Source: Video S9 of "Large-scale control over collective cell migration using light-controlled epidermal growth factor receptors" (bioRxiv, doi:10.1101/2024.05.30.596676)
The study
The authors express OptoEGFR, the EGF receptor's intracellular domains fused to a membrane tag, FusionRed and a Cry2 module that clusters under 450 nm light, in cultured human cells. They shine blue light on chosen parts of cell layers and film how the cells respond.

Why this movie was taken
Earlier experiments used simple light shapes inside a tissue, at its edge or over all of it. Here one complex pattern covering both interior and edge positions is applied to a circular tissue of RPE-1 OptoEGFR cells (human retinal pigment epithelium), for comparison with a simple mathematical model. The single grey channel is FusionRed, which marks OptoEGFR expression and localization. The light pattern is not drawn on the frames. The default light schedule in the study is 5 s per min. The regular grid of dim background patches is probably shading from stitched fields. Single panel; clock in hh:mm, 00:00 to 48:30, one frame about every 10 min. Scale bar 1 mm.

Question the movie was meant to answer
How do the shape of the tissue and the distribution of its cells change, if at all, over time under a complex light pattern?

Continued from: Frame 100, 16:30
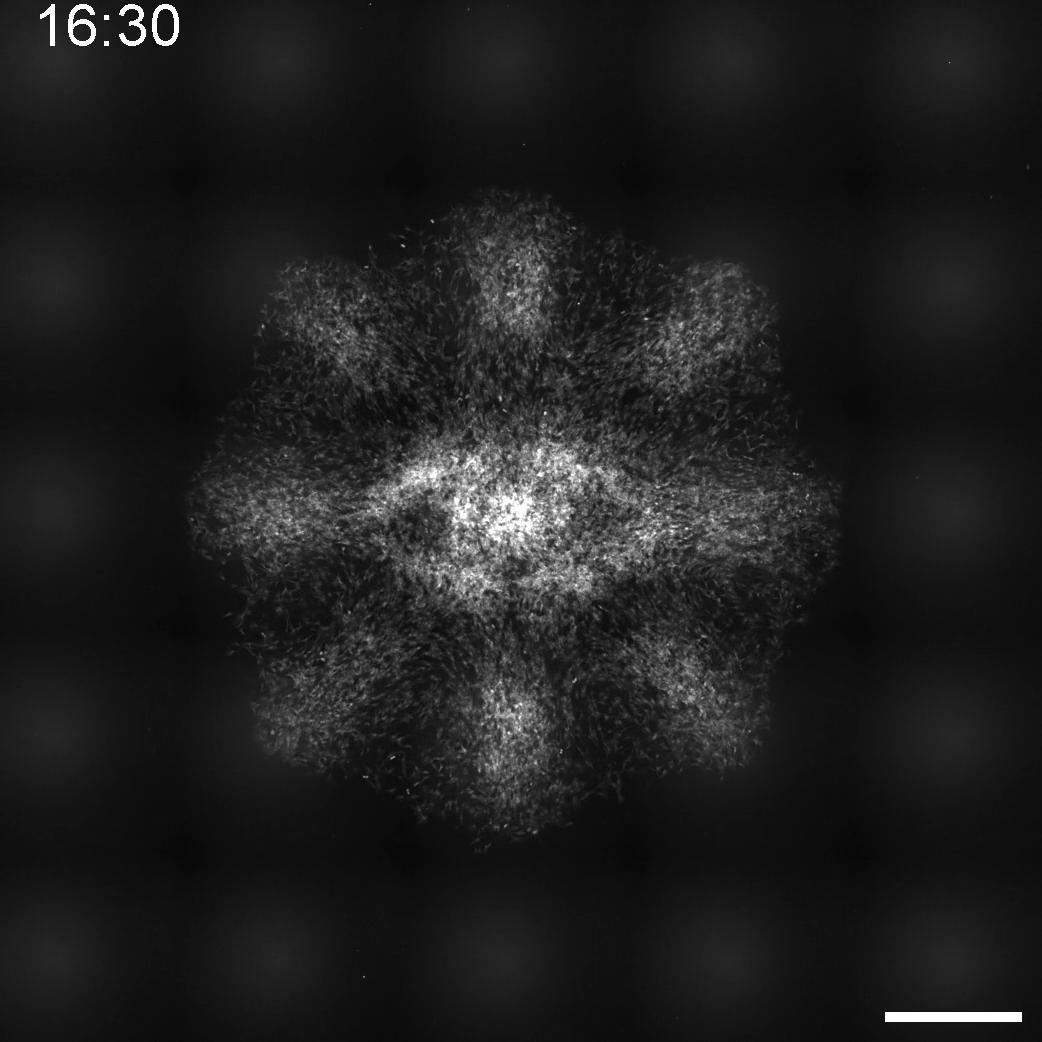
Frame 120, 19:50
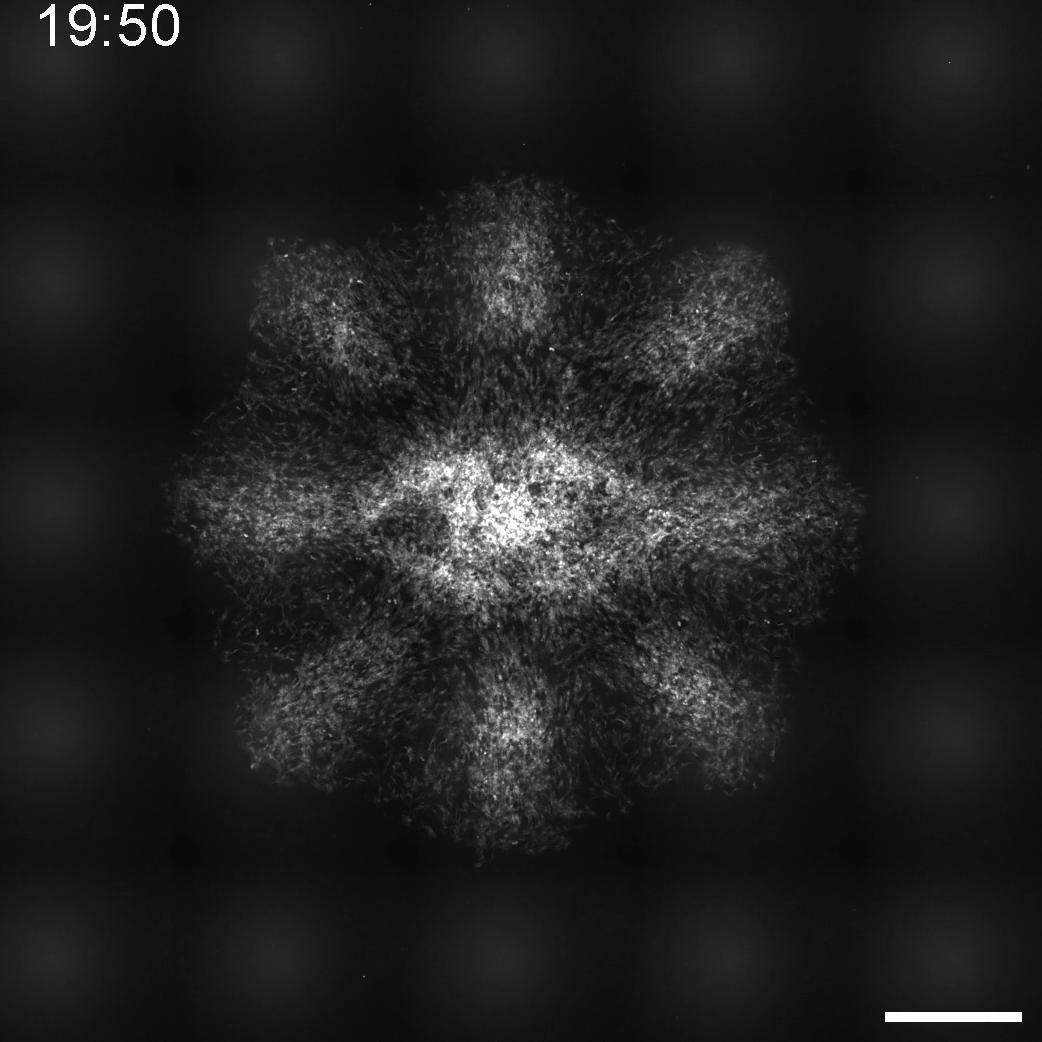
The tissue is still spreading and lobing outward, while its centre becomes more crowded. The upper left arc broadens toward the core and the space between them gradually fills, and the core's densest part enlarges. Both pockets remain: the right one looks patchier, but neither closes relative to the ring. The slow drift toward the ring from above and below has almost stopped, falling from about 3 to 1 µm/h, so the crowded centre is probably no longer drawing in many neighbours. Growth in cell number or in receptor level could then account for part of its further brightening, though no division is resolved. Small dark pits appear in the dense sheet, perhaps gaps or weakly expressing cells.

At the free edge, the left and right lobes advance about 40-50 µm/h and the upper and lower ones about 30-35 µm/h, taking the width to about 5.1 mm. The margin between lobes advances only about 28 µm/h, so the notches deepen. Cells stream along the spokes at 20-30 µm/h against about 12 in the gaps, which fits protrusion guided along lit strips toward open space.

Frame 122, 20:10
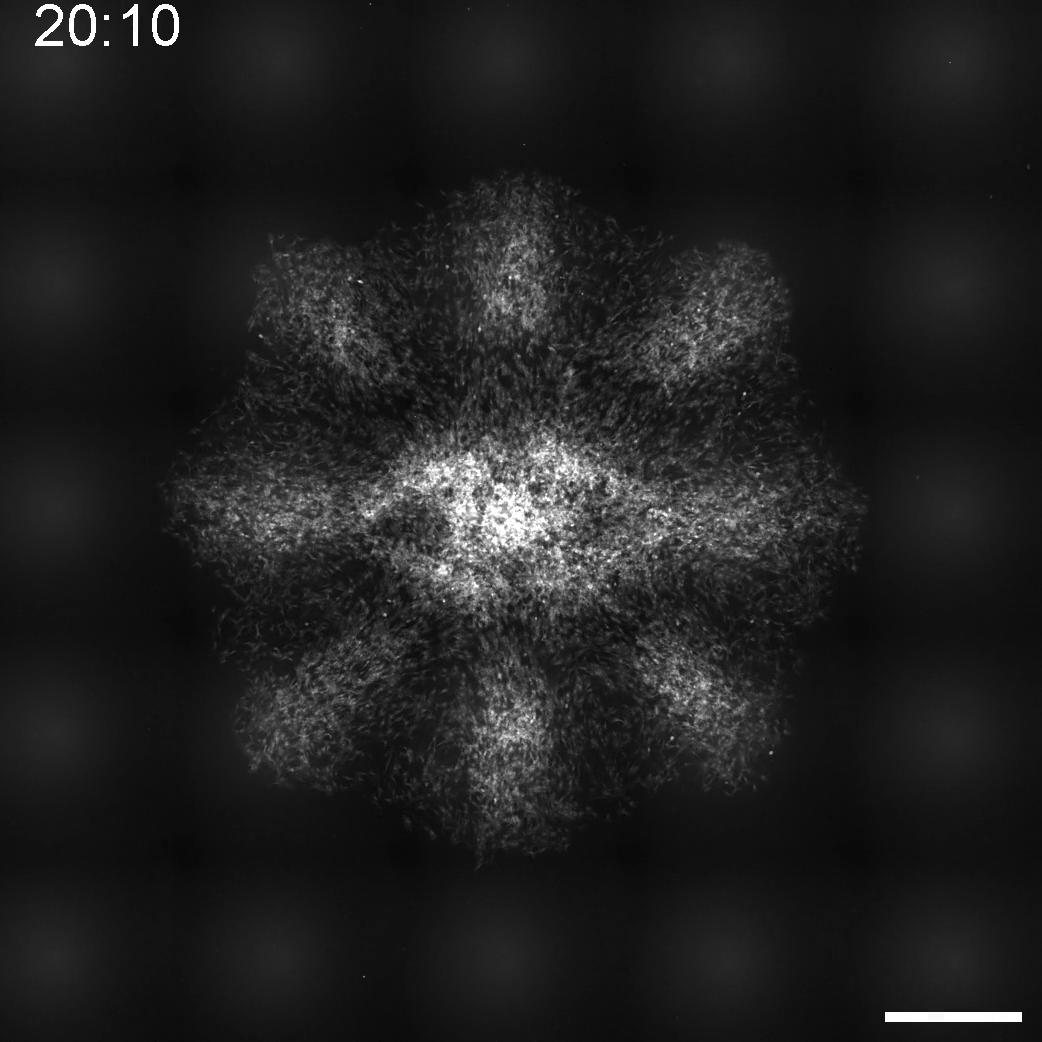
The tissue holds its layout over these twenty minutes, with no net redistribution that can be separated from small frame-to-frame differences. The core, the sparse left pocket, the patchy right side and all eight spokes keep their places. The edge moves outward by at most about 15-25 µm at the upper and right lobes, roughly a cell length and close to the measurement limit. This is compatible with the earlier speeds, so the apparent stillness is no evidence that migration has stopped.

The dark pits in the dense centre stay in nearly the same positions, so they are real features lasting at least tens of minutes, though gaps and weakly expressing cells still look alike. Meanwhile, scattered compact bright spots appear or disappear, including one near the inner end of the upper spoke that is lost. Some could be cells rounding up for mitosis, which typically takes well under an hour, but dying cells or floating debris would look similar, and no daughter pairs can be resolved.

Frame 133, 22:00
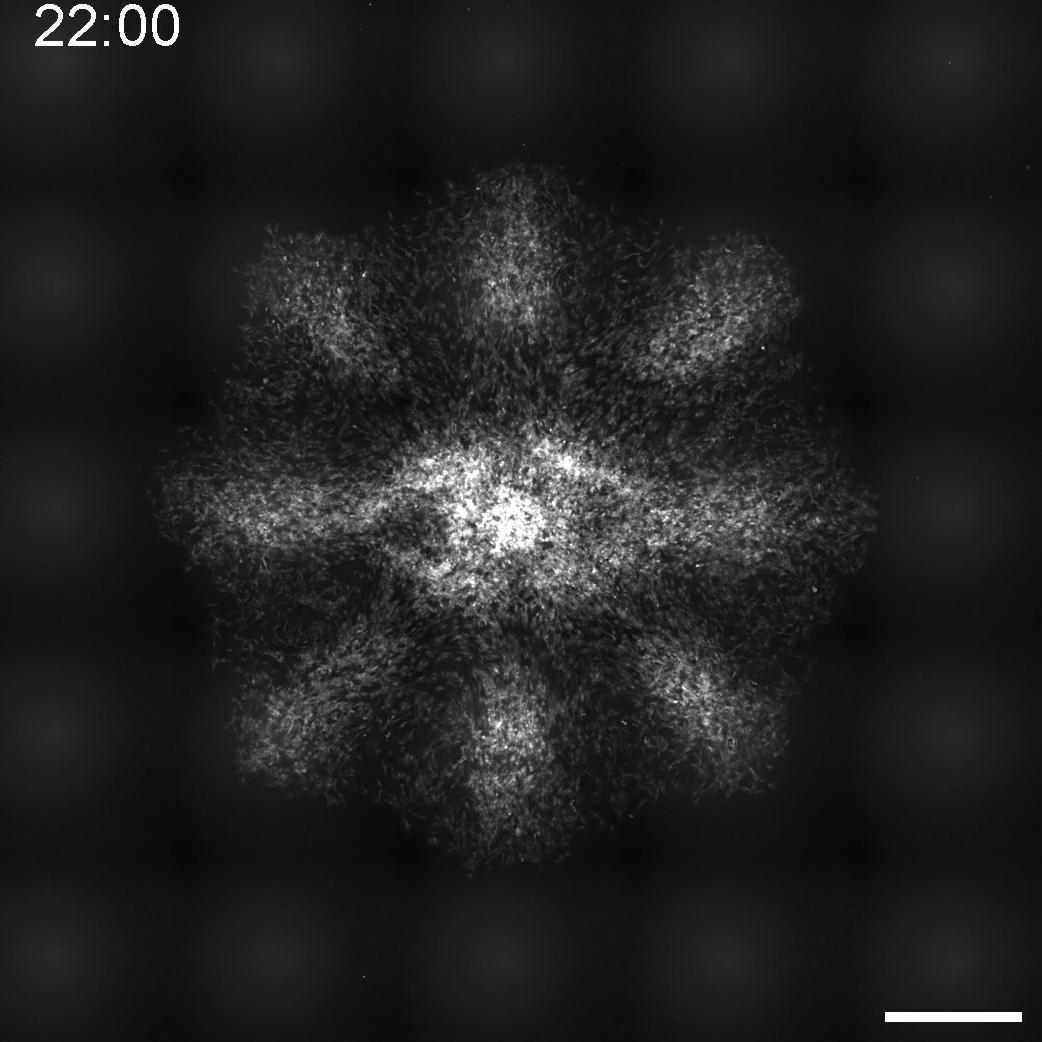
The crowded centre keeps its layout while local densities shift. Cells on the ring's upper right condense into a narrow, bright arc that emerges by about 21:00 and then persists, and the core's outline looks more compact. The right pocket is about as sparse relative to the ring as before, so the arc is a local rearrangement and not a wider re-sorting. Around the ring the sheet no longer moves inward; if anything it drifts out at 1-2 µm/h, and a little farther out at about 6. Cells newly drawn in from outside are therefore unlikely to have made the arc. Cells packing together within the ring, piling up or higher receptor levels are more likely.

Outside, the eight lobes keep extending, the left and right ones at about 40-55 µm/h and the upper and lower ones at roughly 25-40 µm/h, bringing the width to about 5.3 mm. Cells behind them stream along the spokes at about 17-25 µm/h, slower than at 12:30, so the supply from the interior is weakening although the tips have not slowed as much.

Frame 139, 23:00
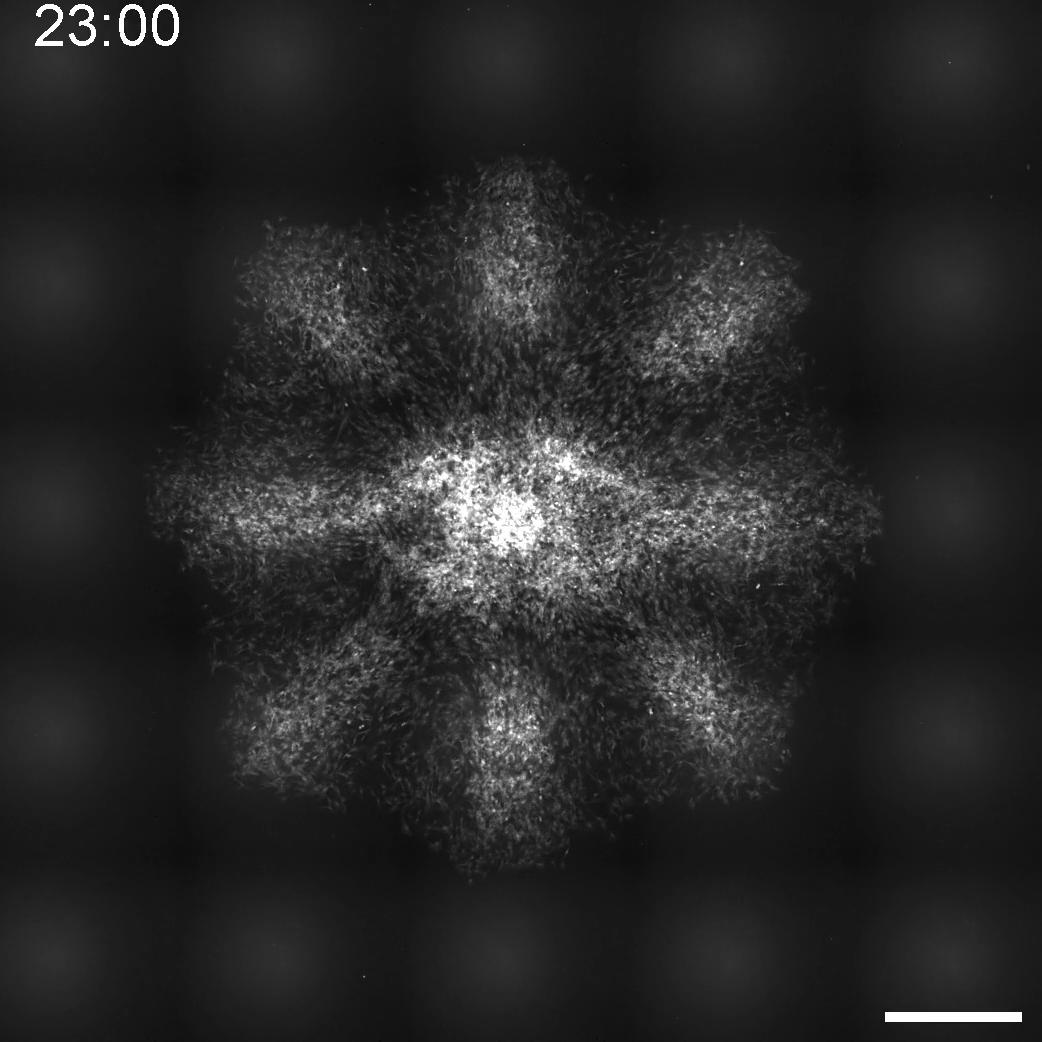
The tissue mainly maintains its pattern during this hour while its edge cells keep migrating. The lobes advance roughly 30-60 µm, taking the width to nearly 5.4 mm. The notches between lobes persist, which fits continued guidance along probably lit strips on top of basal spreading, and cells in the spokes still stream outward at about 17-25 µm/h.

In the centre, the upper right arc and compact core stay put, so the arc is more than a brief fluctuation. The right pocket remains thin but patchy. The left pocket loses a little definition as cells near the core encroach on its margin, and the clump below it loosens into a more even band. These are small changes beside a stable layout: both pockets keep nearly the same contrast with the ring. Local density or slow drift may modify the light bias, and small changes in FusionRed level could contribute, so no lasting trend can be claimed.

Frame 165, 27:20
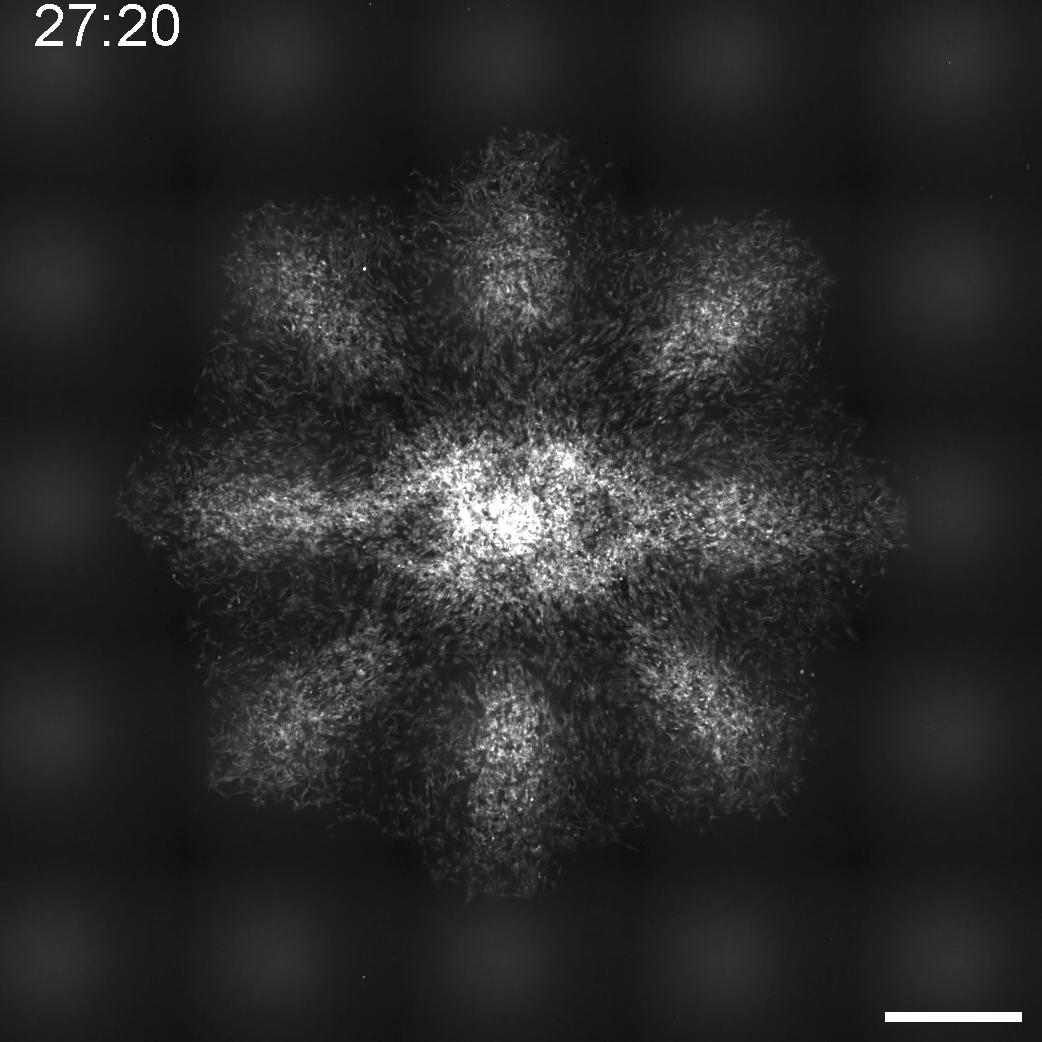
The interior grows denser while its layout holds: the core broadens into a larger dense cluster, and cells gather along the ring's lower right, so the right pocket is easier to recognise beside them. Both pockets keep about the same contrast with the ring, and neither has merged. The ring's upper right arc shortens from a streak into a compact clump. Because the surrounding sheet is drifting slightly outward, not inward, recruitment from outside is an unlikely source of this gain; division, piling-up or higher receptor levels fit better. In the study's unlit disc (Video S5), total FusionRed also about doubles in 24 hours, so such growth need not depend on light.

The left spoke's inner part tightens into a narrow, dense stream reaching the ring. At the margin, the lobes advance about 40-55 µm/h, the margin between them about 26, and the width reaches roughly 5.8 mm. Within the spokes the outward flow quickens from about 14 µm/h in the dense part to 22 near the tip. Leading cells are thus pulling away faster than cells behind replenish them, which stretches and thins the tip. The tip might also have passed the lit area, which the undrawn pattern leaves open.

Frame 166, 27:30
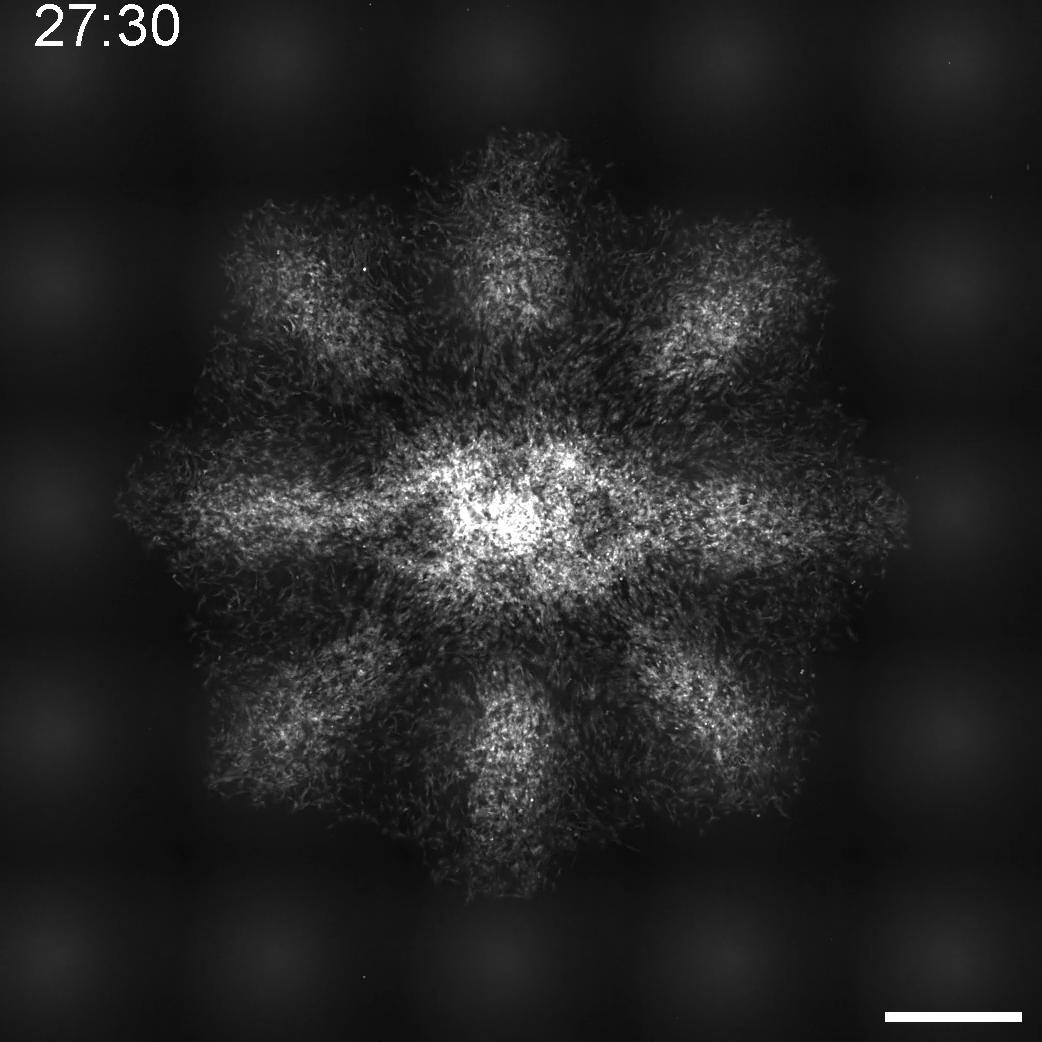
The tissue keeps its arrangement over these ten minutes: the core, both pockets and all eight lobes stay in place, and any edge advance is at most about a cell length, as expected at the earlier 40-55 µm/h. The whole field, cell-free areas included, is slightly dimmer than before, so the core's duller, grainier look is no loss of cells or receptor.

Cell packing differs across the lower tissue. Cells form a dense, finely textured sheet within the spoke, but lie as separate, elongated cells in the gaps and toward the spoke's thin tip. Below the ring, many cells point outward toward the spokes. Over the preceding hours this part of the sheet drifted outward at about 5-10 µm/h, so these cells probably feed the spokes, not the ring. Thin tissue there is expected where a nearly motionless centre adjoins an outward-moving periphery.

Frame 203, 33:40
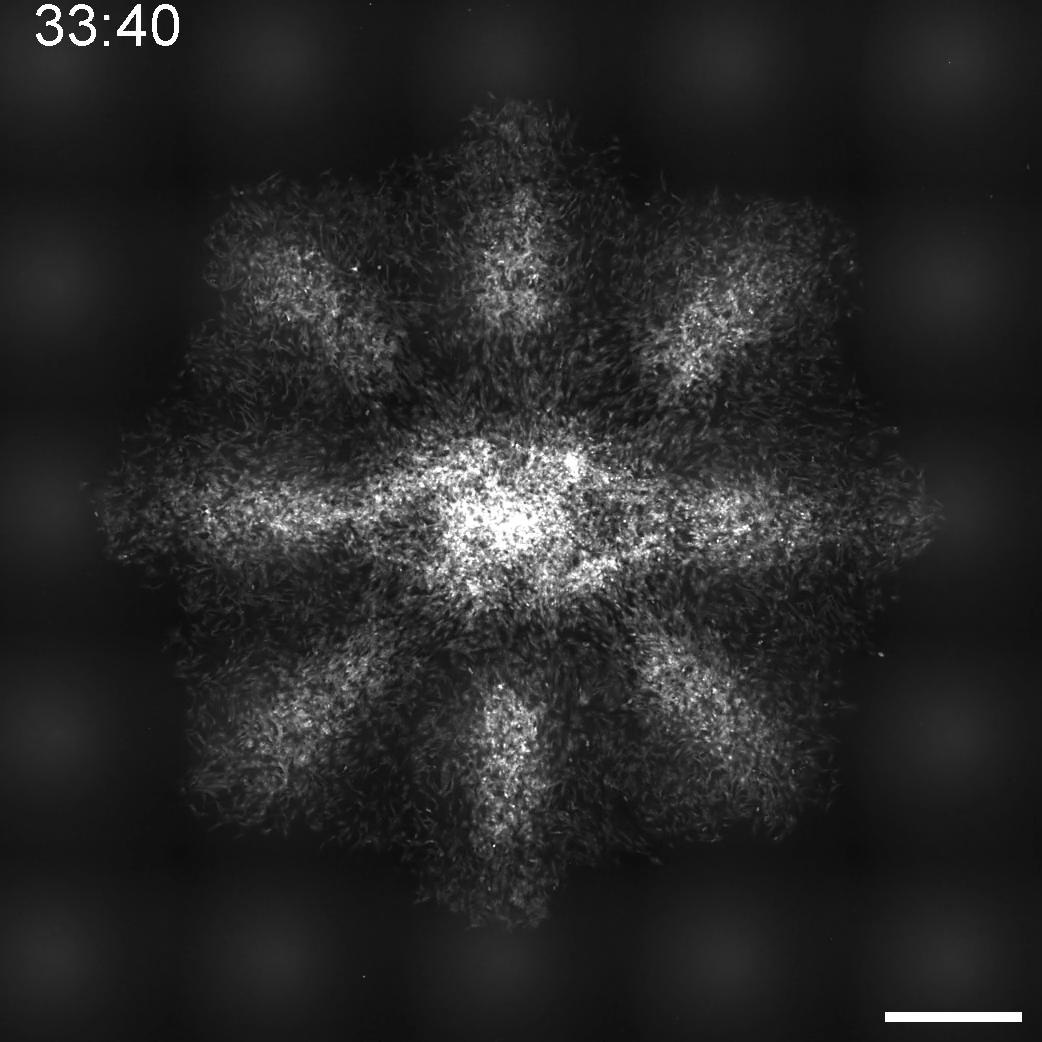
Cells are packing into narrower compartments while the edge carries on outward, so gathering and spreading are separating. The upper spoke slims from roughly 0.54 to 0.44 mm and the lower left and lower ones also narrow. In all eight spokes the dense part ends about 2.0-2.4 mm from the centre, while the tips of the vertical and horizontal ones reach about 3.1 mm. A fixed end to the illuminated strips would explain this common radius. Retention is only relative: cells in the dense parts still creep outward at 8-13 µm/h, and those in the tips at about 20, so the tips are drawn out from the spokes. Slow replenishment behind the leading cells remains possible.

In the centre, the core stays dense and broadens, spilling toward the ring's lower left. Cells on the ring's lower right condense into a distinct streak from about 31:40, sharpening the right pocket's border. The sheet around the ring is almost still, so this is mostly local packing, to which division or higher receptor levels could contribute.

The four leading lobes advance about 30-40 µm/h, taking the width to roughly 6.2 mm, somewhat slower than a few hours earlier.

